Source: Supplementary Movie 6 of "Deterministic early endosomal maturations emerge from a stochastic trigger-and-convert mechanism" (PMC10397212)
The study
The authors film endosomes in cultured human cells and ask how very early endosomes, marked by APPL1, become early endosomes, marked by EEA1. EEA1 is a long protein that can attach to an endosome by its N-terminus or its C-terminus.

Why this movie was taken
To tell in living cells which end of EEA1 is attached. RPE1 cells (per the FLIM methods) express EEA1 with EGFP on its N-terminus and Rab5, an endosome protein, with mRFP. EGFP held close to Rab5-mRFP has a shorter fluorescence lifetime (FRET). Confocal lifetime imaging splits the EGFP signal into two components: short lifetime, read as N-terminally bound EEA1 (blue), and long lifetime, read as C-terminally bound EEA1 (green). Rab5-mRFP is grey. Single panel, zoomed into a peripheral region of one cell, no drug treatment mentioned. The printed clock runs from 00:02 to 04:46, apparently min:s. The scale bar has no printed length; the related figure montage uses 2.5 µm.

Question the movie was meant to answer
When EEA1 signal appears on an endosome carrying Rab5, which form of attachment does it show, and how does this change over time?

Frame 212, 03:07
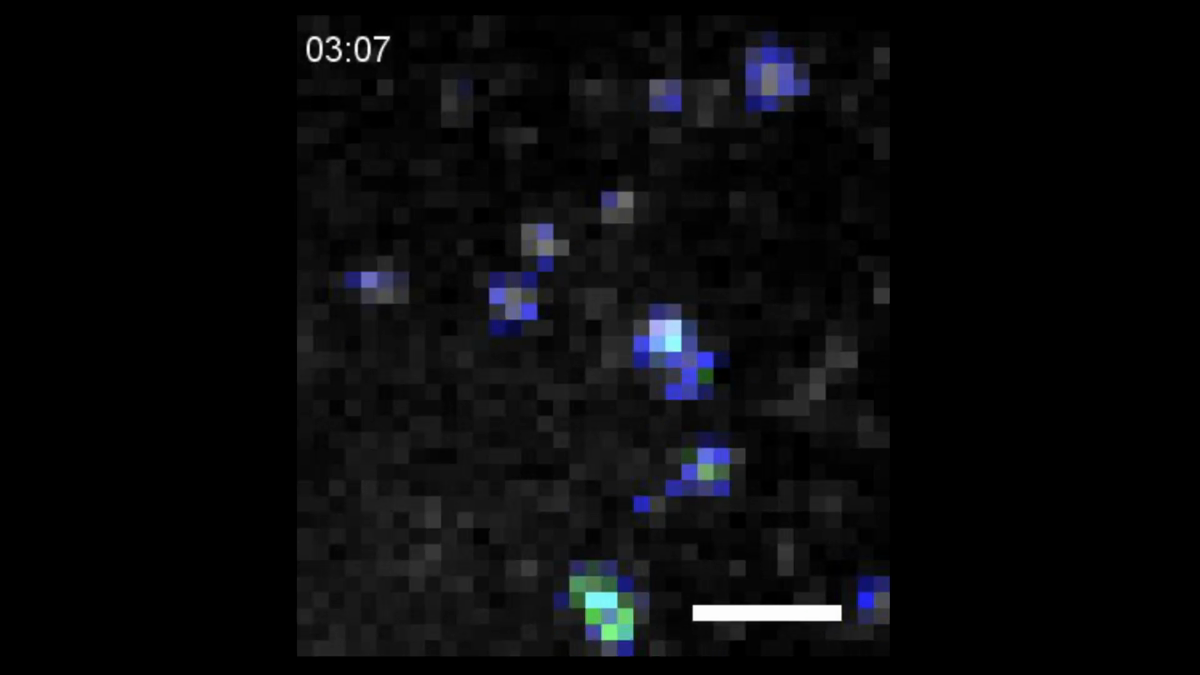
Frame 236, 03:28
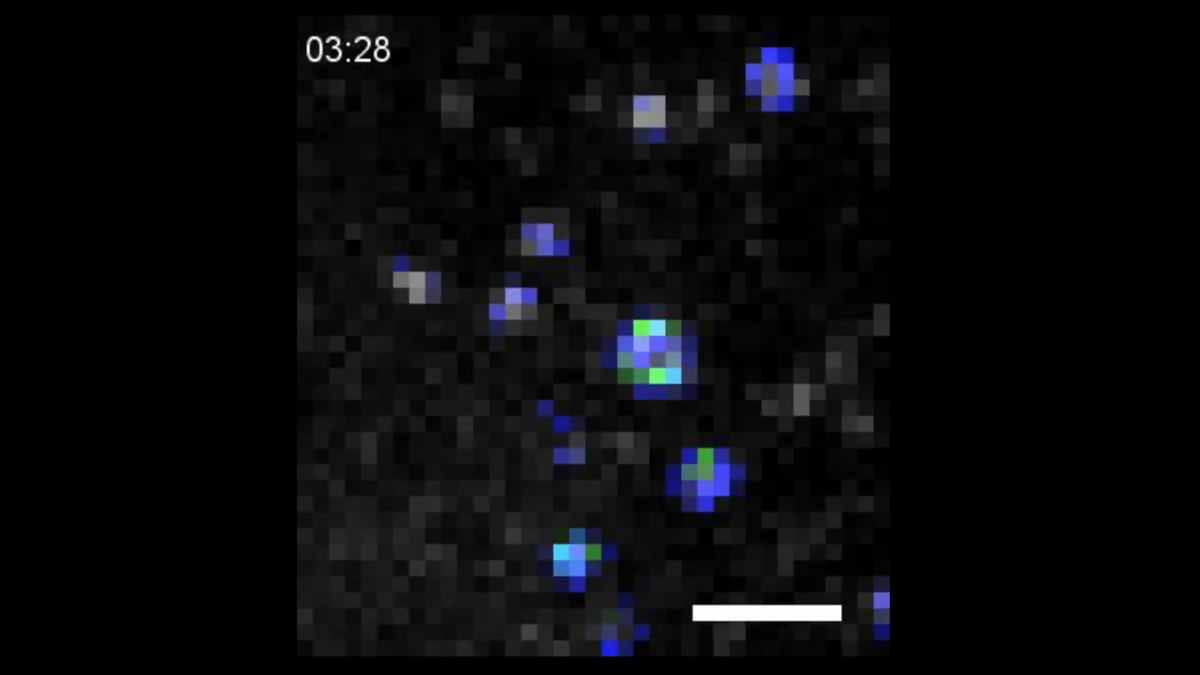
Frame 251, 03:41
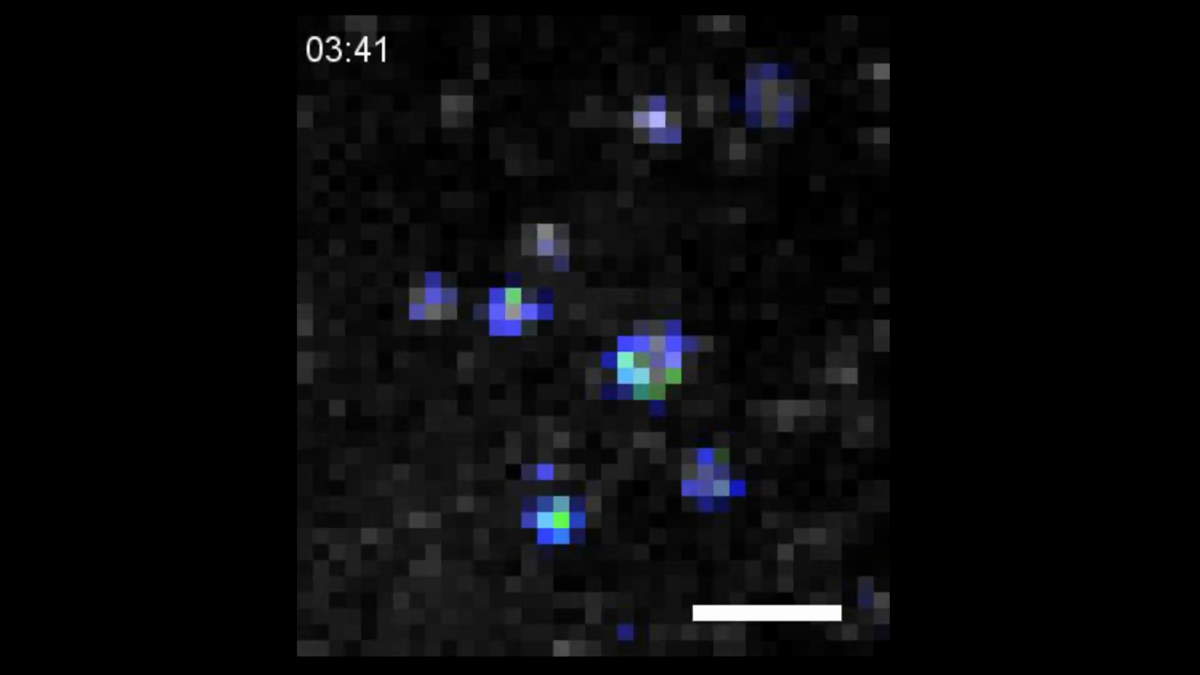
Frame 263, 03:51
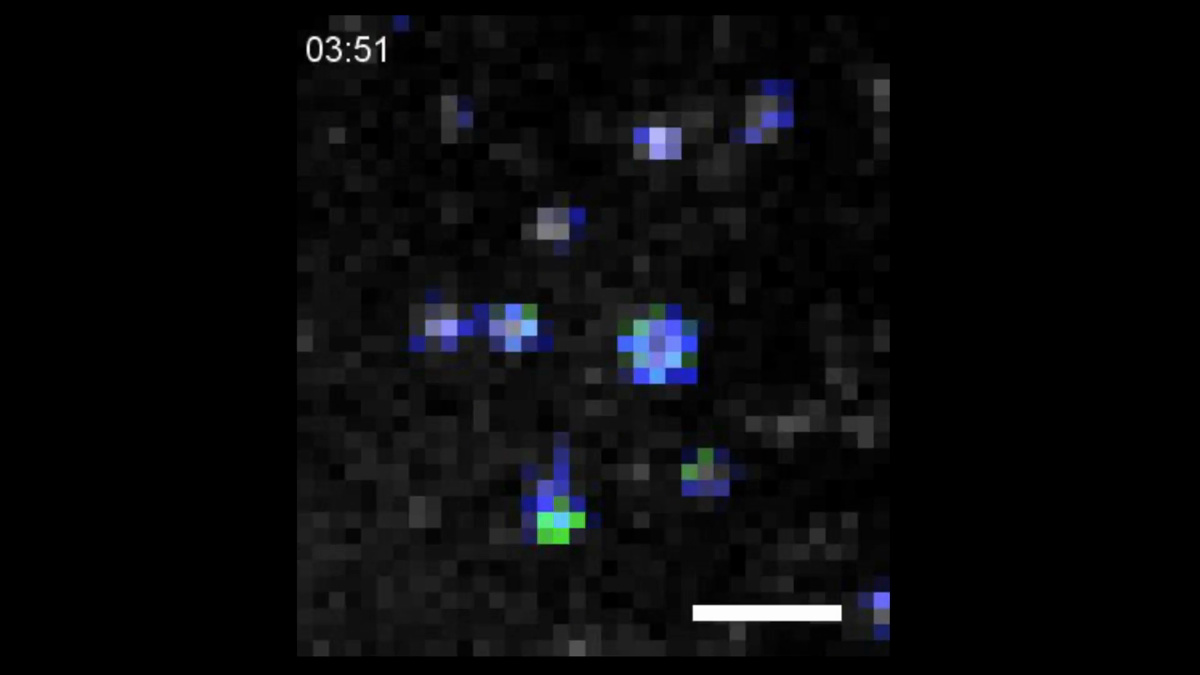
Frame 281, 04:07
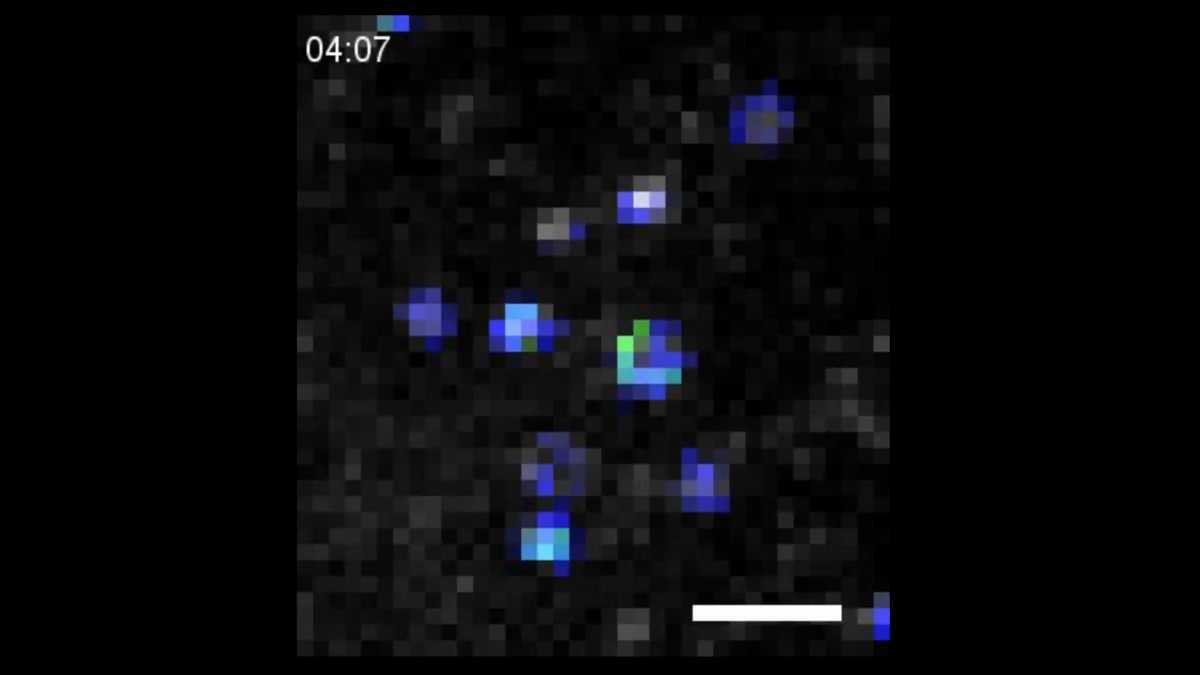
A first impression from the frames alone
Contact brings mixed EEA1 and C-terminal gain within seconds, a faster route than solitary conversion. Seen: when the upper Rab5 punctum overlaps the central endosome (02:54-03:07), a bright focus of Rab5 and both EEA1 forms appears at the punctum's end, although it had carried only intermittent N-terminal EEA1. The focus lasts to about 03:20, before the body rounds into a ring with more than double the C-terminal signal. A similar mixed focus forms on the top punctum against the ring at 04:43-04:46. The lower pair also becomes one C-terminal-rich body on overlap at 03:07. Established geometry: EEA1 bridging two Rab5 membranes should put EGFP near Rab5 and read as N-terminal, so tethering alone does not predict the C-terminal gain. Inference: membrane or lipid mixing, or a fusion-site hotspot, could let C-terminal docking spread rapidly to the young endosome. Optical overlap would also sum the signals.

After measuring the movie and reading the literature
Endosome merger precedes a passing EEA1 attachment shift
In the one clear merger of a small Rab5 vesicle with a larger endosome, the signal read as tail-attached EEA1 about doubled beyond the two partners' sum, but roughly 25 s after contact rather than at once, and it faded within about a minute; two of four endosomes that did not visibly merge gained as much over a similar time.

EEA1 can hold an endosome by either end. The first reader proposed that contact between a young Rab5 vesicle and an older endosome spreads the C-terminal form within seconds, faster than an endosome converts alone. Whether contact causes any gain cannot be tested here: there is one clear merger, in one confocal plane, with no content or lipid marker.

What is seen is narrower. A Rab5 punctum with weak N-form EEA1 moves down, touches the central endosome and becomes indistinguishable from it. From 03:01 to 03:22 a bright focus of Rab5 and both EEA1 forms sits at the junction. In a box holding both partners little changes: C 276 then 332, N 1995 then 1804, Rab5 2151 then 2052. The focus is mostly superposition. From about 03:24 the body is a ring and C reaches 653 with N at 1899; the change point is 03:27. The rise survives different boxes, thresholds and removal of clipped pixels, so adding two partners does not explain it.

Several measurements go against the proposed mechanism. The gain reverses: by 04:20-04:43 C is 184 with N unchanged. Only 1 of 3 assessable contacts came with C gain; in the ring's second contact C stayed low until the last two acquisitions, and the lower-left body lost C beside its partner. Two of four endosomes without visible merger gained as much over 60-90 s: left, C 3 to 578 then 696; lower-central, 79 to 1122. In both, N rose too. A doubling with flat N occurred in 0 of 105 overlapping windows elsewhere, the one feature that sets the merger apart, although I chose that condition afterwards. Rab5 also fell by 13-29%, depending on background.

The two extra examples do not replicate it. The 04:43-04:46 focus is two acquisitions before a repeated image. The lower pair was C-rich and edge-cut before overlap, and later parts.

The paper already links C gain to fusion in its text, and Fig. 3e and Movie 7 plot it: 2 of 6 fusions are followed by a clear rise, over 55-100 s, with N rising as well. Fig. 3b shows C rising within a minute in 20 seeded endosomes. Figs 2 and 4 and Supp. Figs 11 and 12 show no partner-sum test.

What remains is one coalescence followed, after a delay, by a transient C excess. Fluctuation, rotation or focus could produce it. Many aligned fusions with volumetric lifetime data would decide.

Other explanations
These overlap and need not sum to one.
1. Optical overlap only. Explains the focus, since pooled Rab5 and N do not rise in it; does not explain later C. About 75% for the focus, 15% for the ring.
2. Spontaneous C fluctuation unrelated to contact. For: lower-central goes C 79 to 1122 and back to 139, left goes 3 to 696, without visible merger. Against: in both, N also rose; with flat N, 0 of 105 windows; C moves from junction to ring. About 30%.
3. Focus change or rotation bringing a C-rich part into the plane. For: single confocal plane, ring shape appears as C rises, C later falls. Against: N flat. About 20%.
4. Low-photon two-component fitting or display clipping. For: authors acknowledge reduced photons. Against: the rise survives clipping and threshold checks. About 10% as sole cause.
5. Fewer Rab5-mRFP acceptors near EEA1. For: Rab5 falls 13% or 29% depending on background. Against: Rab5 is lower still in the late phase when C is low, and the paper's Supp. Fig. 11 shows lifetime not tracking donor:acceptor ratio. About 10%.
6. Lower pair: overlapping and parting at the field edge. About 85% for that pair.

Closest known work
PMC10397212 (opened; the source) is nearest: same assay, fusion-linked C gain in Fig. 3d,e. Differs: rises over about 55-100 s, N rises too, the N:C trend lasts over 1000 s, no partner-sum test. Left as new: one transient, flat-N doubling that moves from junction to ring and reverses.
PMC7194439 (opened, passages): EEA1-GFP vesicles in live HeLa fuse and divide; incoming EGF vesicles fuse with EEA1 vesicles into hybrids with segregated domains. Differs: no EEA1 orientation.
PMC3673817 (abstract only): EEA1 ubiquitination in fusion; orientation not mentioned.
PMC12162657 (abstract only): Rab21 also recruits EEA1, a possible source of EEA1 far from Rab5-mRFP.
PMC8491906 (abstract only): FYVE docking to PI(3)P membranes by simulation; supports the C-terminal docking premise.

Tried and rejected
Per-pixel C fraction against brightness as a low-photon test: unusable, display clipping forces C above zero at high totals. Whole-field C: no field-wide doubling at 03:24-04:07, but it includes the event. Second focus as replicate: two acquisitions then a frozen image. Lower pair as replicate: prior C and edge cropping. Fixed box after about acq 100: the endosome leaves it, so a moved box and tracker were used. Left endosome as strictly solitary: a neighbour abuts it for a time, then leaves, and C keeps rising. My earlier statement that non-merging gains were fully equivalent: narrowed, since their N also rose. Null scan as a significance test: not claimed; windows overlap, the left and right tracks give only two each, and the flat-N condition was chosen afterwards.

